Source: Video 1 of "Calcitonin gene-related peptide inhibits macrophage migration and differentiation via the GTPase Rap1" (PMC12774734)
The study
The authors ask whether CGRP, a neuropeptide released by sensory neurons, affects macrophages, which are precursors of the odontoclasts that resorb tooth roots. They use mouse bone marrow-derived macrophages (BMMs) in culture and a rat tooth replantation model, and examine cell movement, cell shape, protrusions and signalling.

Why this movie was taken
It is one of three live recordings of BMMs from the CGRP group (Videos 1-3), to be compared with two of control BMMs (Videos 4-5). The BMMs come from male C57BL/6J mice; CGRP was used at 10^-8 mol/L in the culture experiments. The image is greyscale; no fluorescent marker is mentioned for the movies, and the microscope is not stated. The white box at upper right is the magnified area, and the red arrow points out one BMM chosen by the authors. The legend calls it 20-second imaging, which probably means playback length; the real duration and frame interval are not given. No clock or scale bar is visible in the first and last frames.

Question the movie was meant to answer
How do the shape, protrusions and position of CGRP-treated macrophages behave over time?

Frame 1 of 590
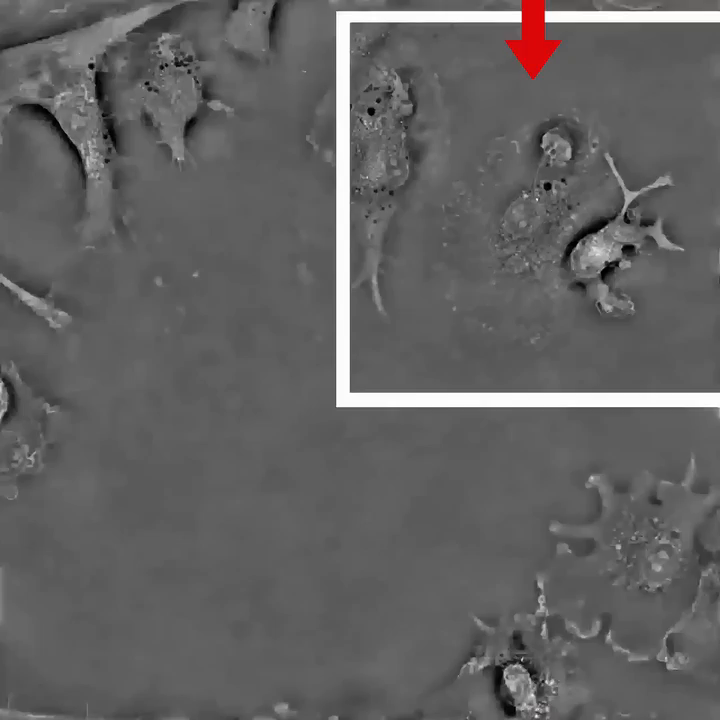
These bone marrow-derived macrophages crawl by pushing out actin-driven protrusions, anchoring them to the dish and pulling the body along with myosin contraction. Macrophages also use protrusions to survey their surroundings and can fuse into resorbing odontoclasts, so motility could affect how precursors reach a root. CGRP classically acts through the CLR/RAMP1 receptor, raising cAMP, which can retune Rho-family GTPases and the cytoskeleton. The movie asks how exposed cells behave, though only the control recordings can show whether CGRP causes it.

The population starts out sparse and diverse in shape. In the boxed area, one macrophage is spread so thin that its margin nearly vanishes, leaving a visible nucleus, granular organelles and dark, round vacuoles or droplets around it. A small rounded body, joined to its centre by a fine strand, sits near its upper edge under the arrow; it could be a small cell, debris being handled or a retracted fragment. Beside it, a compact, thick macrophage extends forked, stiff-looking arms and a lobed process, suggesting it is probing in several directions without one dominant front. Elsewhere, elongated cells and a broad cell with scalloped, finger-like edges show other adhesion states. One still frame cannot tell which protrusions are advancing or retracting.

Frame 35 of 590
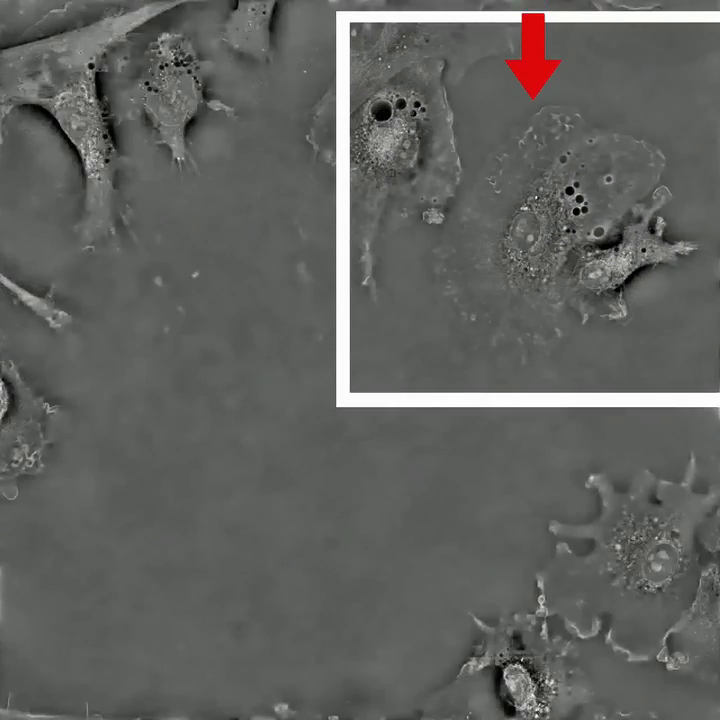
The marked macrophage is spreading while its body stays almost in place: its nucleus barely shifts, but a broad, thin lamella with a sharp edge now extends around its upper side and toward the compact neighbour. Rac- and Arp2/3-driven actin branching probably builds such a sheet. Enlarged dark vacuoles cluster beside the nucleus at the lamella's base, with ringed ones farther out. They are probably macropinosomes, formed when ruffles close over fluid, because dense parts of these cells look bright and lipid droplets, which have a high refractive index in label-free holotomography (PMC12919655), would be expected to look bright too. The contrast method is not stated, however, and no ruffle closure is seen.

The rounded body and its strand have gone; engulfment, detachment or flattening into the sheet are all possible. The compact neighbour has withdrawn its long fork and flattened, exposing its nucleus, and the left-hand cell has gained a lamella and larger vacuoles.

These changes appear in one step between still periods, so their speed and order are unresolved. Cells outside the box keep their shape throughout, and may be a held image rather than stationary cells.

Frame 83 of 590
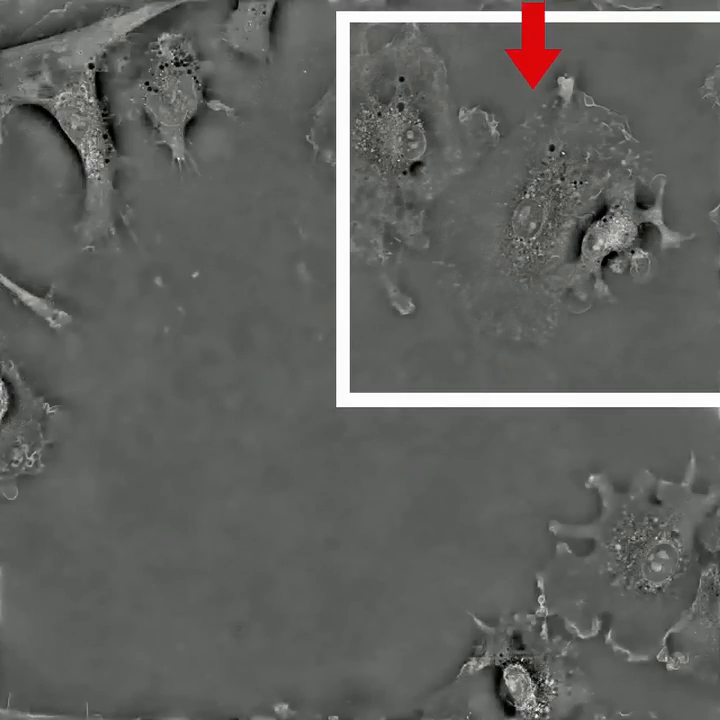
The marked macrophage is remodelling its edge while staying anchored. Its nucleus hardly moves, but the smooth lamella first develops curled ruffles over its upper part, then reaches farther upward with a folded margin and a thick, raised tip. Ruffles like these probably form where actin pushes membrane upward because adhesions fail to hold it down, so strong protrusion has not become travel.

The dark vacuoles regroup into one larger vacuole with a row of smaller ones, then dwindle to one medium-sized vacuole above the nucleus and a few small ones. The left-hand cell's largest vacuole pales and fades, leaving several smaller ones. This turnover favours fluid-filled macropinosomes over stable lipid droplets; in macrophages generally, macropinosomes shrink as they lose salt and water (PMC9630563). The steps hide any individual fusion, and a focus change could contribute.

The compact neighbour rounds up and thickens again, keeping branched arms, which suggests myosin contraction with its tips still attached. It abuts the marked cell, but their outlines stay distinct, with no sign of fusion.

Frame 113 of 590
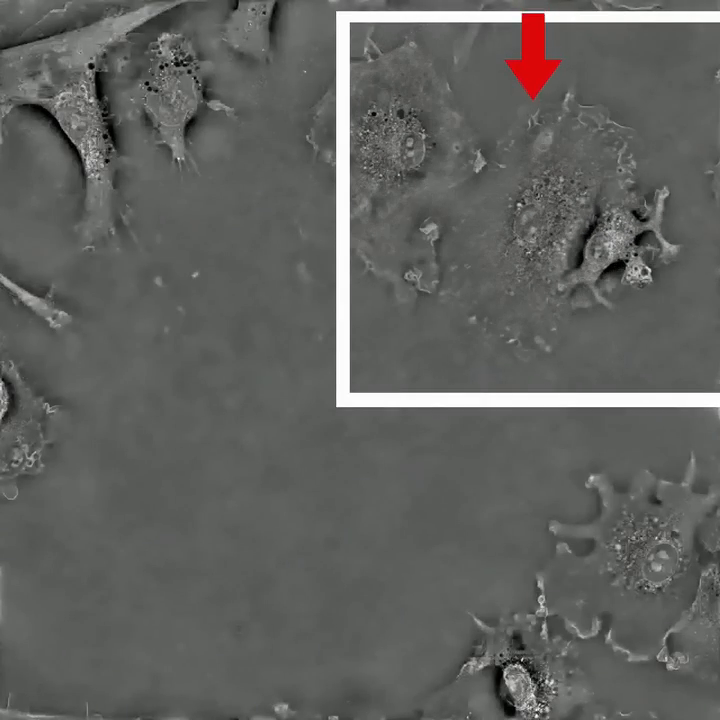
The marked macrophage is now ruffling around much of its rim instead of pushing out one dominant sector. Its thick upper tip has shrunk to a thin spike, while small folds line the upper and right margins and new ones dot the lower edge. The nucleus still hardly moves, so actin activity probably spreads around an anchored body without establishing a front and rear.

Its last conspicuous dark vacuole is now gone, and the left-hand cell also loses most of the larger vacuoles beside its nucleus. Continued shrinking or emptying is probable, but because both cells change together a focus shift could contribute, although both nuclei can still be made out. The left-hand cell has also lost its blunt lower tail and reshaped its margin into a broad sheet with ruffled patches.

The compact neighbour extends a thick forked process along the marked cell's lower side while keeping its opposite arm. Its small ringed lobe has become a dense, vacuole-filled knob, possibly a macropinocytic ruffle. The two cells remain distinct.

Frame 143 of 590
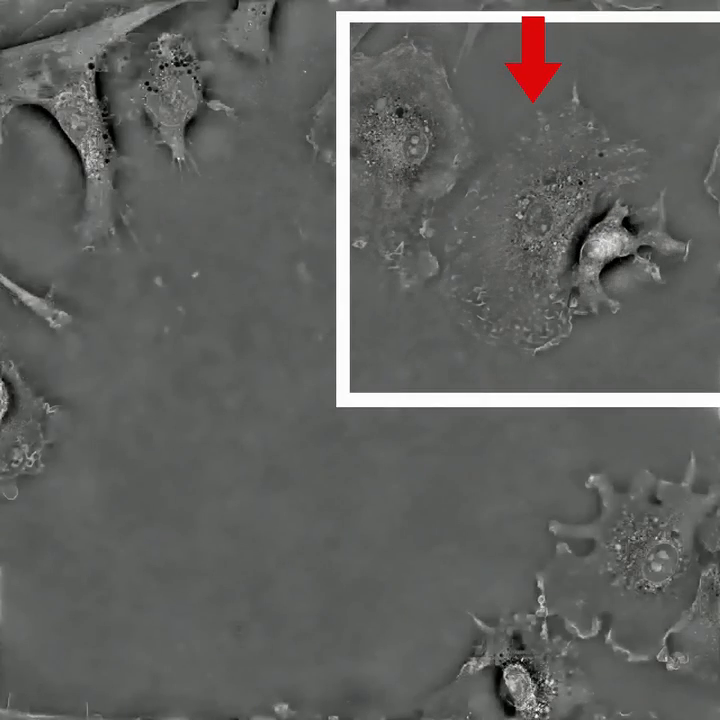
The marked macrophage is shifting its protrusive activity from one end to the other, still without travelling. Its ruffled upper and right rim has flattened and narrowed to a spiked, tapered tip with fine streaks to the right, while the lower sheet now has a crisp, curled edge and many short folds. Rac-driven actin assembly has probably moved to the lower side, but the nucleus has barely shifted, so no lasting front has formed. A few small dark vacuoles have returned above the nucleus, as expected if vacuoles form and empty repeatedly.

The compact neighbour has thickened into a smooth, arched body. Its vacuole-filled knob is gone, and its lower process has shortened to a blunt foot, consistent with myosin contraction against remaining attachments. The left-hand cell has withdrawn its ruffled projection toward the marked cell, leaving a gap and a rounder edge. Contact between neighbours thus appears changeable, and no fusion is visible.

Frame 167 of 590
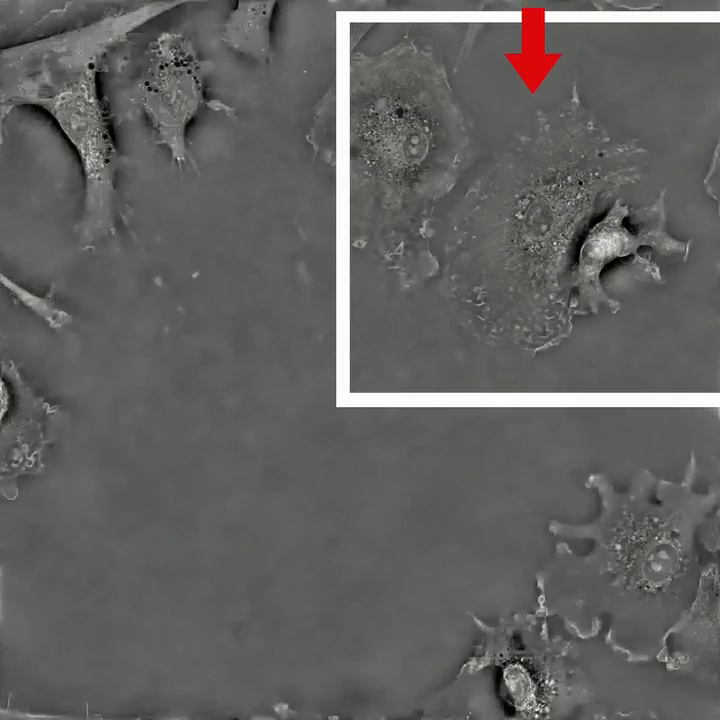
None of the macrophages visibly changes over this interval. The marked cell keeps the same lower-side ruffles, spiked upper tip and small dark vacuoles above its nucleus, and the compact neighbour holds the same arched body and blunt foot. The left-hand cell also keeps its gap from the marked cell.

This is probably one time point held on screen rather than a resting cell. In macrophages generally, ruffles fold and collapse within minutes and granules jostle continually, yet here even the finest folds and organelles stay in place while only the authors' arrow moves. The stillness therefore gives no evidence that actin turnover, vacuole traffic or myosin contraction has paused, and the length of the hold should not be read as how long the lower ruffles persist or the neighbours stay in contact.

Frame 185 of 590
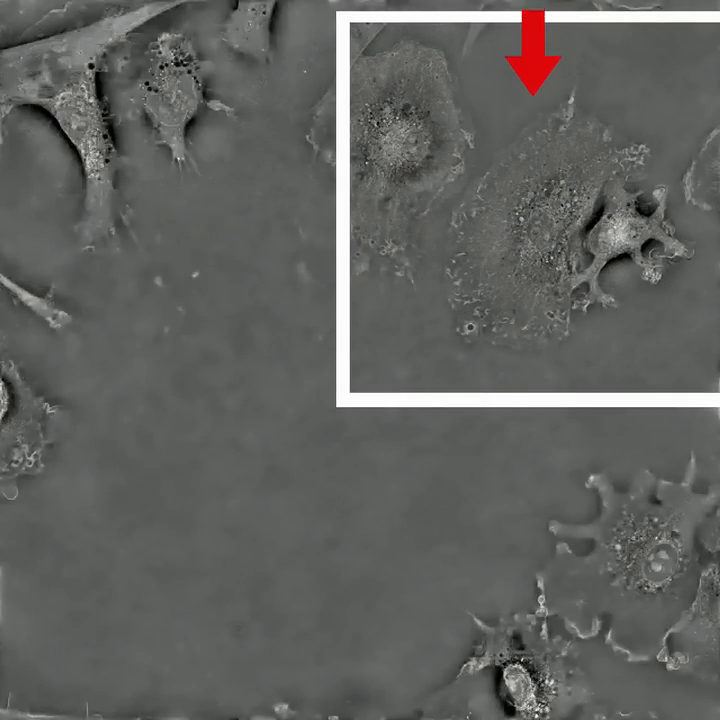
The marked macrophage redistributes its ruffling again while staying anchored. The curled lower edge has flattened, short folds now line the lower-left margin, and the spiked streaks toward the compact neighbour have become a cluster of curly ruffles. Near the lower-left rim, one ringed structure encloses a dark centre. It is probably a circular ruffle or newly formed macropinosome, the most direct support so far for fluid uptake at ruffles, although its closure is not seen.

The compact neighbour opens from an arched body into a web of branched arms with curled tips, and its lower process lengthens into a thin fork. Contraction has probably relaxed as actin pushes the arms out. The left-hand cell has flattened its lower ruffles and gained small folds facing the marked cell, but the gap remains. Both flat cells' nuclei are now obscured by granules, through organelle movement or a focus change. Another cell's rounded margin, until now just inside the box, has advanced farther in from the right.

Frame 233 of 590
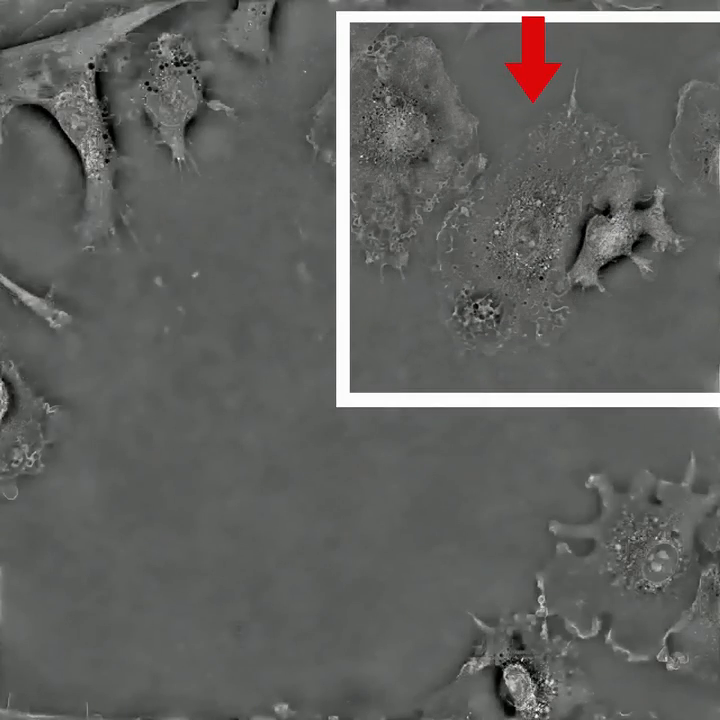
The marked macrophage concentrates its ruffling into one patch while its body stays anchored. Folds first thicken along the whole lower edge and the upper right. Most then subside, while the lower-left rim, where the ringed structure had been, gathers a compact rosette of folds packed with dark, round vacuoles. This is probably a focused burst of macropinocytosis, with local Rac and PI3K signalling building many actin cups at once. Vacuoles appearing among the folds strengthen the fluid-uptake reading, although no cup is seen closing. The nucleus is visible again and has hardly moved, so this local actin activity still produces no travel.

The compact neighbour withdraws its curled branches, first into fewer, straighter arms, then into a thick, short-armed body with a thin lobe above, suggesting renewed contraction. The left-hand cell spreads ruffles and vacuoles toward the marked cell, nearly closing the gap. The cell entering from the right advances slightly further. No fusion is visible.

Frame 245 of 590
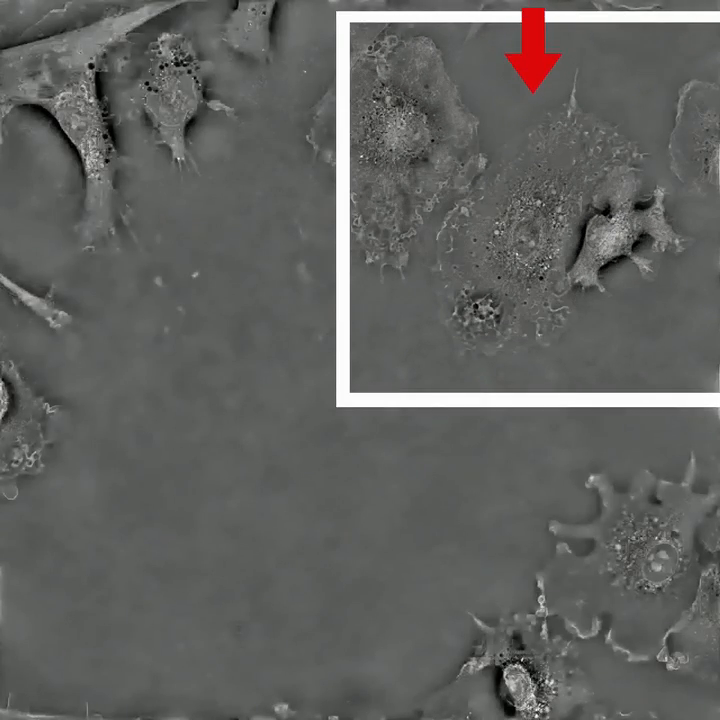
None of the macrophages visibly changes over this interval. The marked cell keeps the same vacuole-packed rosette at its lower-left rim, with each fold and dark vacuole in place. The compact neighbour holds its short arms and thin upper lobe, and the left-hand cell stays just short of contact.

As in the earlier still period, this is probably one time point held on screen. A rosette of active macropinocytic ruffles would be expected to change quickly, since in macrophages generally such cups fold, close or collapse within minutes and the new vacuoles move inward. The hold therefore neither supports nor weakens the fluid-uptake reading, and it does not show that the rosette is long-lived. A real test would be whether its vacuoles move toward the nucleus, merge or shrink when the cell next changes.

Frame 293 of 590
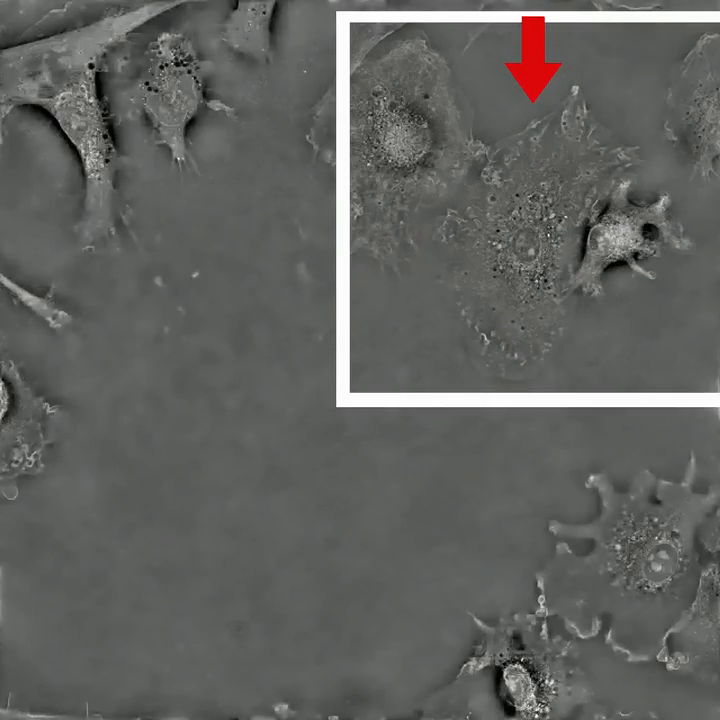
The marked macrophage has resolved its ruffling rosette into vacuoles and is now spreading where it stood. The rosette disappears in one step, leaving a few larger dark vacuoles slightly nearer the nucleus. Later these give way to smaller, scattered ones. That is the inward movement, merging and shrinking expected of macropinosomes, so fluid uptake gains support, although no single vacuole can be followed across the steps.

The lower lobe then extends as a thin, smooth sheet beyond a row of short folds, probably because new adhesions hold the advancing actin sheet down. The upper spike thickens into a short, vesicle-filled lobe. The nucleus still barely moves, so this is polarised spreading without travel.

The compact neighbour first ruffles, then contracts into a rounded body with stubby arms; a dark, round space among them is either a large vacuole or a gap enclosed by meeting arms. The left-hand cell thickens around its nucleus and now appears to touch the marked cell's upper-left rim, without visible fusion.

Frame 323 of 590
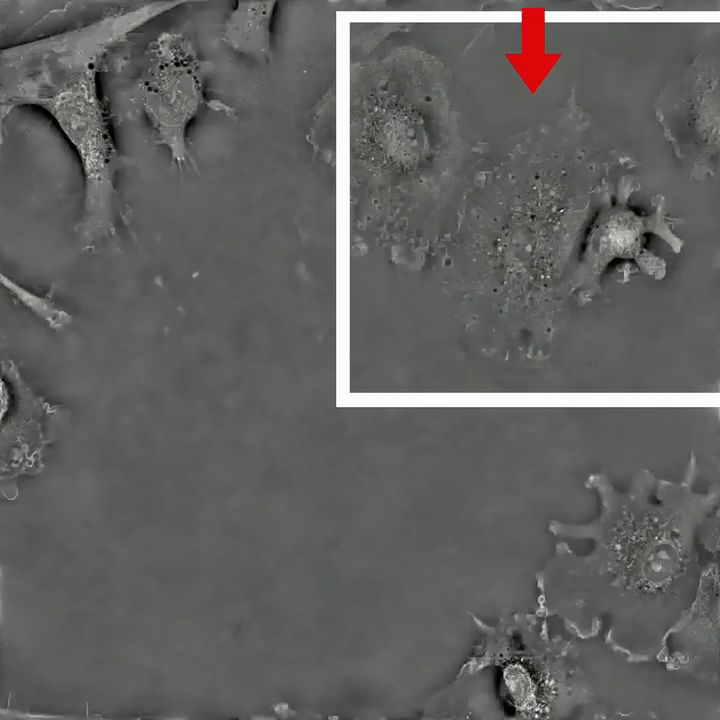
The marked macrophage gives up its latest extension without moving its body, so the polarised spreading in the last note was probably brief. After a hold, one step takes away the clear, thin sheet beyond the lower folds and leaves a ruffled tip with a dark, vacuole-like spot just behind it. The vesicle-filled upper lobe thins to a spike. Adhesions under these protrusions probably failed to mature, letting membrane tension and actomyosin pull the edges back. Dark vacuoles are now scattered more widely, consistent with continued turnover, but the nucleus and fine folds are blurred just after the step, so small losses are uncertain.

The compact neighbour stays contracted while replacing its stubby arms with thicker, lobed ones. Its dark space disappears as the arms rearrange, favouring an enclosed gap over a vacuole, though emptying is possible. The left-hand cell's nucleus shows again beside its packed granules, and its lower margin ruffles near the marked cell, while their upper contact is no longer clear. No fusion is visible.

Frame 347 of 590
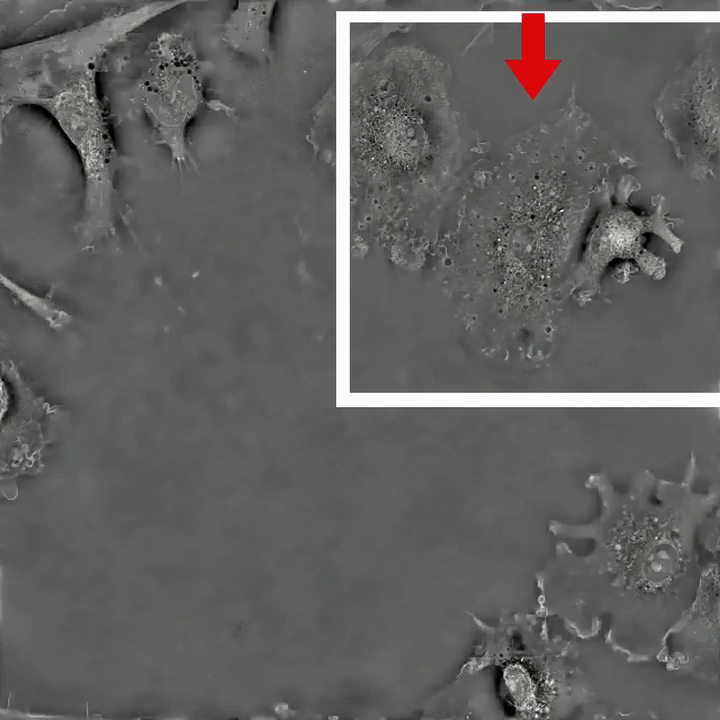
None of the macrophages visibly changes shape or position over this interval. The marked cell keeps its thin upper spike and ruffled lower tip, and the compact neighbour keeps its contracted body and lobed arms. As in earlier still periods, this is probably one held time point, so it says nothing about how long these protrusions last.

Fine detail sharpens as compression blur clears, which settles some doubts from the last note. The marked cell's nucleus is again discernible among granules, close to its earlier place, so losing the lower sheet did not move the body. Small dark vacuoles, several ringed, are spread from around the nucleus out to the thin margins, consistent with macropinosomes at different stages, though none can be followed here. The left-hand cell keeps a thick, granule-packed centre with vacuoles. Small folds lie between it and the marked cell, but whether their membranes touch remains unclear, and no fusion is visible.

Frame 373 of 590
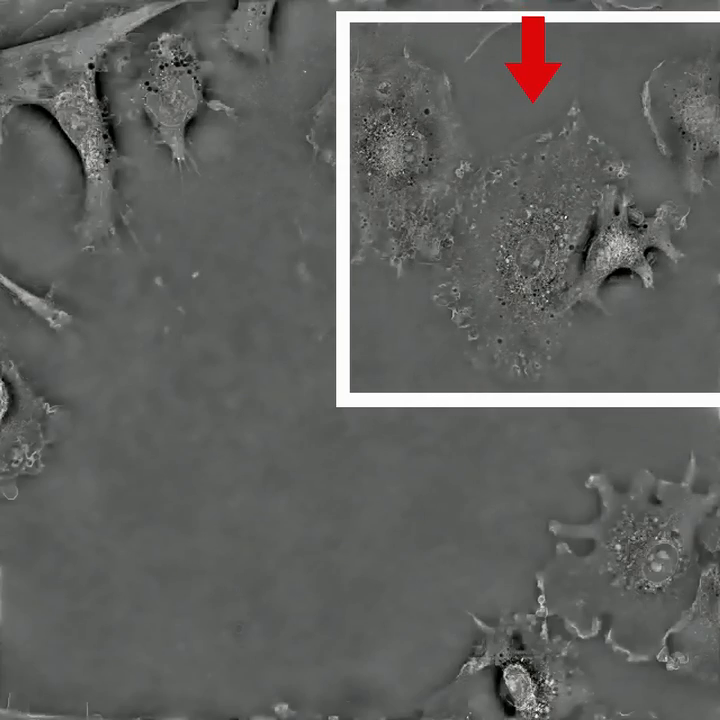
The marked macrophage returns to ruffling around its rim while widening its lower end, again without travelling. After a hold, one step adds a fringe of curled folds at the lower-left margin, which now bulges outward, and places folds along the upper edge below the spike. The lower tip reaches slightly farther, so the retraction noted earlier was not lasting. Rac-driven actin assembly is probably active at several sites at once, leaving no single front. The dark spot behind the lower tip has gone and granules form a tighter ring around the nucleus, consistent with vacuoles shrinking or moving inward, while the nucleus shifts only slightly.

The compact neighbour spreads from a rounded body into an arch, with webbed arms and a thin foot beside the marked cell; its concave lower edge suggests tension between attached ends. The left-hand cell keeps its ruffled lower lobe, now crowded with small dark vacuoles, and thin spikes at its base may be retraction fibres. The right-hand cell advances a long, curved ruffle into the box. No fusion is visible.

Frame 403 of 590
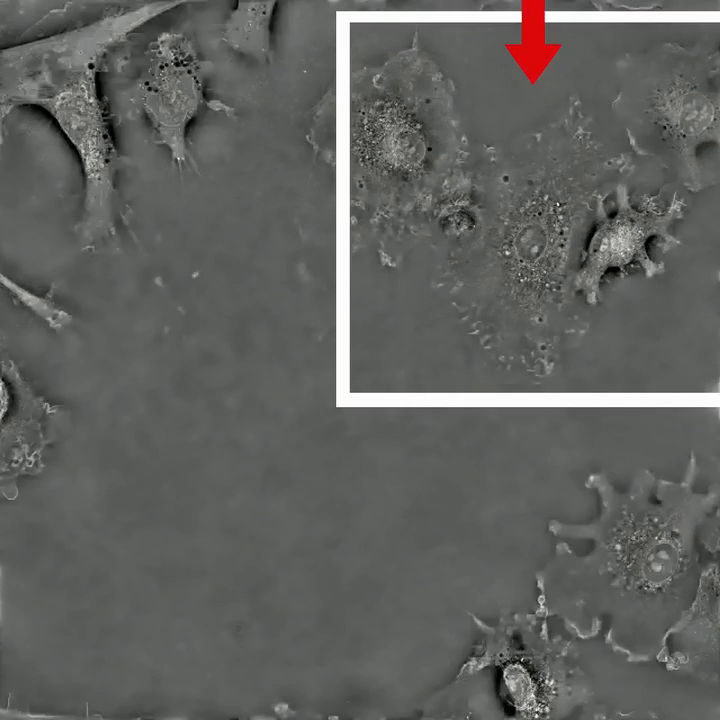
The marked macrophage gives up its curled rim ruffles and lies flatter, still without travelling. After a hold, one step replaces the folds at its lower-left bulge with rows of short ones and subdues those below the upper spike, so that burst of actin assembly was probably brief. Its granule ring thins, leaving the nucleus clearer and only slightly nearer the upper end, with dark vacuoles lined up on the side facing the compact neighbour.

The left-hand cell does the reverse: its granules and vacuoles crowd around the nucleus, a thin spiked lobe extends upward, and a dense ringed knob with a dark interior appears where it faces the marked cell. This may be a circular ruffle or a macropinocytic cup, though a particle being engulfed is possible and its owner is uncertain.

The compact neighbour pulls its foot off the marked cell's side into a thick, knobbed stump, suggesting contraction, and opens a gap. The right-hand cell moves farther in, bringing its nucleus into view, and its long ruffle breaks into short remnants that lie closer to the marked cell, so its front has advanced rather than retreated. No fusion is visible.

